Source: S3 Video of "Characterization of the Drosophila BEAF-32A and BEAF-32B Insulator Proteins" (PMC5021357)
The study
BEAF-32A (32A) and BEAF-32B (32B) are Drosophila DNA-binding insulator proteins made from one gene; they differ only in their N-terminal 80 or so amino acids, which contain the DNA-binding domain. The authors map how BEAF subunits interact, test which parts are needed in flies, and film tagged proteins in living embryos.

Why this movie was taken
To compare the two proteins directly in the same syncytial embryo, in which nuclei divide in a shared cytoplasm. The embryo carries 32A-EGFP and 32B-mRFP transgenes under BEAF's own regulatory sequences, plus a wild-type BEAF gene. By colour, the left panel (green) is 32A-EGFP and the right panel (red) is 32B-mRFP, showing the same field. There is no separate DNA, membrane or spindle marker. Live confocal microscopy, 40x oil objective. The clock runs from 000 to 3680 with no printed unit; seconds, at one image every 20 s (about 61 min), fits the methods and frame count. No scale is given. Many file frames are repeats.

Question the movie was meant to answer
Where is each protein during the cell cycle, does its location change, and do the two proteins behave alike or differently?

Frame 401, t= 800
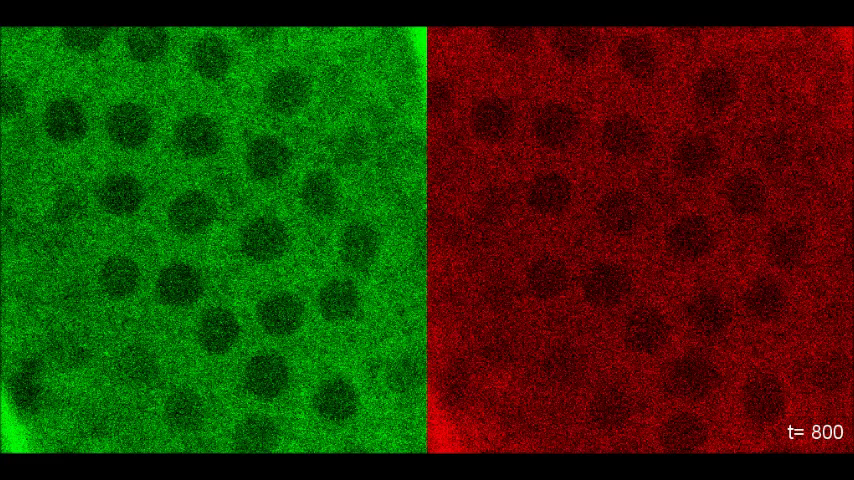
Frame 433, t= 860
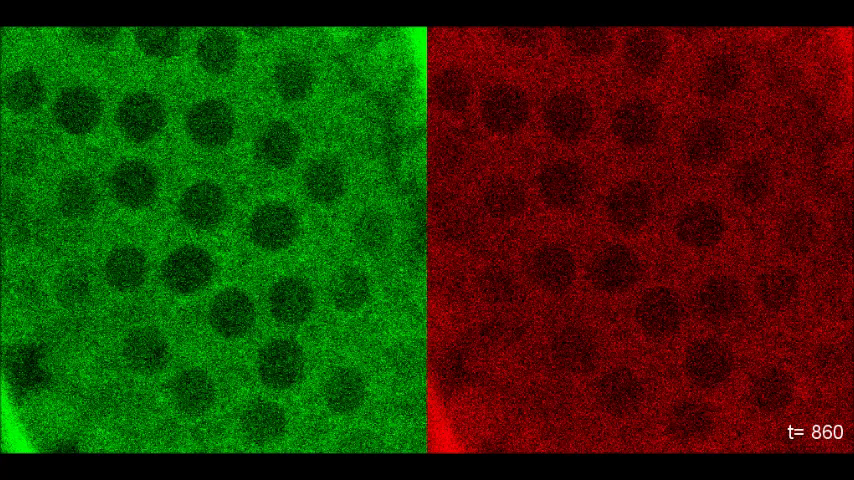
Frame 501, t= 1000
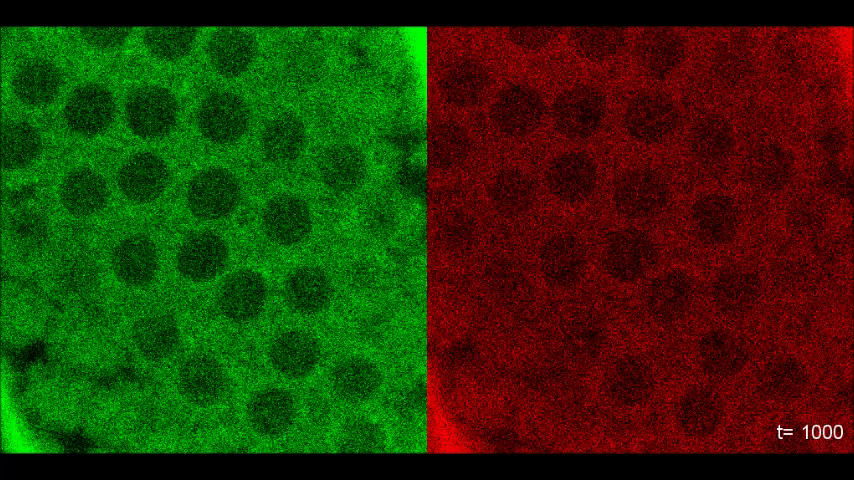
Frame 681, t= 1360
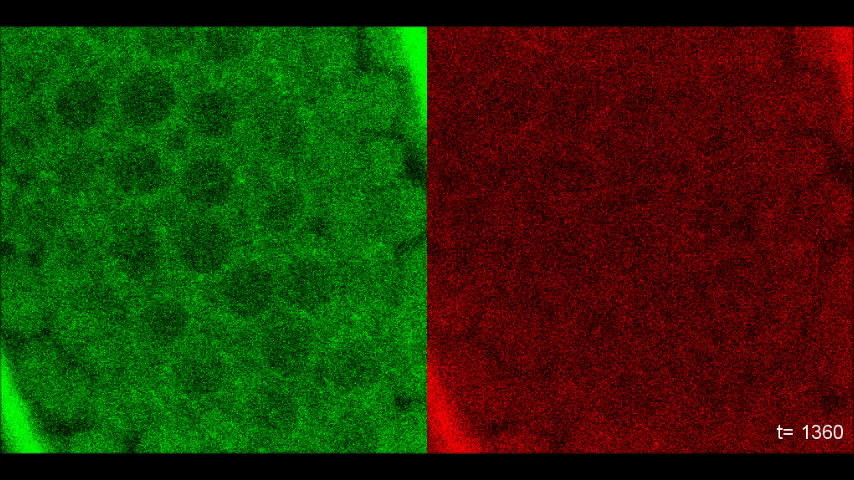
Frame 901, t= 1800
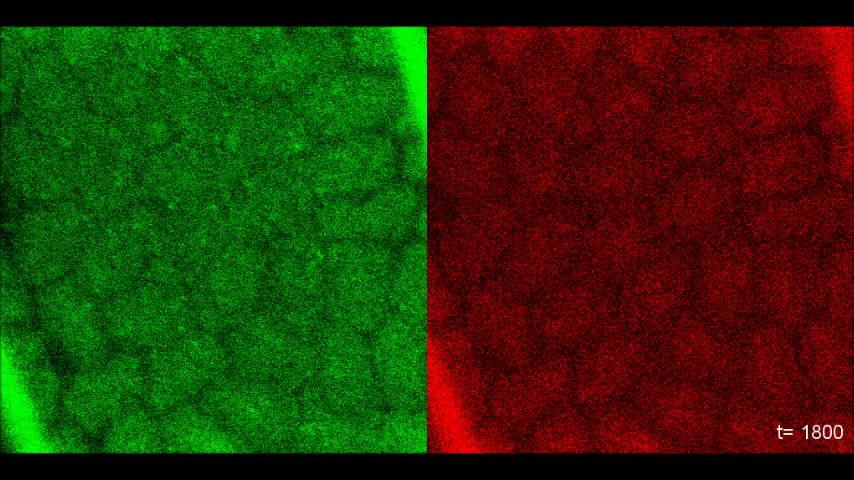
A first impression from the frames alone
32B loses its nuclear deficit while 32A stays partly excluded from the same nuclei. Frames show matching dark discs in both proteins at 1040. By about 1460-1680 the discs are still obvious in 32A and gone in 32B. The notes' readings are about 44% and 38% low at 1040, 29% and 12% at 1360, and 22-26% and about 0% after 1500. Because both are read in the same nuclei, a focus shift cannot easily produce opposite outcomes. Inference: the N-terminal 80 or so residues, which include the DNA-binding domain, change import, export or retention. A tag effect remains possible. The background asks whether the two differ, so this is a direct answer rather than a surprise.

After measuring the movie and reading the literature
32B enters nuclei before its sister protein 32A
In one fly embryo, two sister DNA-binding proteins start equally depleted from newly formed nuclei, but over about a quarter of an hour one (32B) becomes even across the nuclear edge while the other (32A) stays partly outside until just before division; the authors already report this.

The test that would settle the cause, swapping the tags, cannot be run from these files, and no second movie shows both proteins in a syncytial embryo. What follows is therefore one embryo.

When nuclei re-form after division, both BEAF proteins are left mostly in the cytoplasm and nuclei look like dark discs. In the first complete interphase both start about 40-46% low. 32B then rises until it is even with its surroundings at about t=1480, while 32A stays about 25% low until near prophase. Green is lower than red late on in 25 of 25 tracked nuclei, in 19-20 of 20 with positions taken from neighbouring frames, and in 21 of 23 in a third pass.

Common artefacts do not account for it. The channels align and are unclipped. A synthetic 25% deficit added to the late red frames is recovered, and the red result does not depend on black level. Red nuclear signal rises while its surround falls, so protein is moving, not only bleaching. A shared focus wobble exists (r=0.62 late on) but is much smaller than the gap.

The mechanism is untested. 32A always carries EGFP and 32B mRFP. The rule is also not fixed: in the preceding interphase of the same embryo, 10 nuclei exclude both proteins equally and let both in together. In the following one, 46 nuclei show only a slight difference. In S4, 32A alone becomes faint or invisible as discs during a long interphase, so its persistence did not repeat there, though focus is uncontrolled. In S5, 32B alone still makes plain dark discs near the end of a 10-11 min interphase, although one of my two measurements there shows a partial fall (a check against). Neither isoform nor tag alone seems to dictate early entry.

The source paper already says this. It states that in many embryos 32B enters nuclei before 32A, which enters just before prophase, citing Fig 5D/E of this very embryo, and that in some embryos 32B enters later with 32A. It offers the N-terminal explanation, and the figure shows the effect plainly. The nearest other paper opened, on Spc105, shows a different protein entering in prophase.

What is left is small: numbers for a published statement, and the fact, not found in the text, that the split is absent in one interphase and present in the next within a single embryo. That may be a stage effect, or one embryo's accident. Tag-swapped embryos filmed over cycles 11 to 14 with a nuclear marker would decide.

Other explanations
(1) Focus change: about 5% as the cause. Same nuclei and plane in both channels, and green deepens 0.21 to 0.29 (t=1480-1720) while red stays near 0. Against my reading: across 13 late frames the small green and red wobbles correlate (r=0.62), so a shared focus component exists; it is too small to remove the 0.25 gap. (2) Red noise, bleaching or wrong black level: about 3%; the injected deficit is recovered and offset does not matter. (3) Channel-specific haze that changes with time: about 5%, not directly tested. (4) Tag effect, such as cleaved mRFP or different maturation: about 25-30%. A constant tag effect is hard to fit with the equal earlier interphase; a stage-dependent one is not excluded. (5) Longer interphase or later stage lets the faster protein show itself: about 40% as part of the mechanism. In S5, 32B discs are plainly dark near the end of a roughly 10-11 min interphase (frame 57, t=1120), whereas here about half the 32B deficit is gone in that time. The S5 measurement is mixed, see tried_and_rejected.

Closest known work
PMC5021357 (source, opened): same finding, same embryo, same inference; lacks quantification and the cycle-by-cycle comparison. That is all that is left as new. PMC3352094 (opened in passages): Spc105 is excluded from syncytial interphase nuclei and imported in prophase, and its C-terminal part is not excluded; similar timed entry, different protein, no isoform pair. PMC9897672 (opened, keyword passages only; they held nothing on this). PMC5973196 (opened, keyword passages): BEAF modification and 32A-32B trimers, nothing on entry timing in those passages. PMC4967450 (search summary only, not opened): pores inserted into the blastoderm nuclear envelope.

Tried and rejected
Measurements against or weaker than my reading: (a) S5 by fixed tracking falls from 0.40 to 0.26 (t=840 to 1200, 11 nuclei), whereas re-detecting the ten best discs gives 0.41-0.44. The images show clearly dark discs at t=1120, so I suspect lost or moved nuclei, but did not prove it; a partial 32B fall in S5 is not excluded. S5's next interphase is steady at about 0.40 (23 nuclei) up to the end of the film. (b) S4 32A by the same tracking: 0.29-0.32 in the shorter interphase (21 nuclei), but 0.20 falling to about 0.10 in the long one (25 spots), where the noise reading is near 0.1 and discs fade from view by about t=1600-1800. So persistence of 32A through a long interphase did not repeat in S4; focus is uncontrolled. (c) Detecting discs in the late average image gives 21 in green and still 6 in red; I did not identify the six. (d) 2 of 23 late spots have red above green. (e) Late wobble correlation 0.62. (f) Third interphase: small difference only, with positions chosen in green. The first segmentation missed many nuclei and was replaced. Between-nuclei control positions were biased by neighbouring dark nuclei and not used as zero. Repeated frames were removed (186 kept).

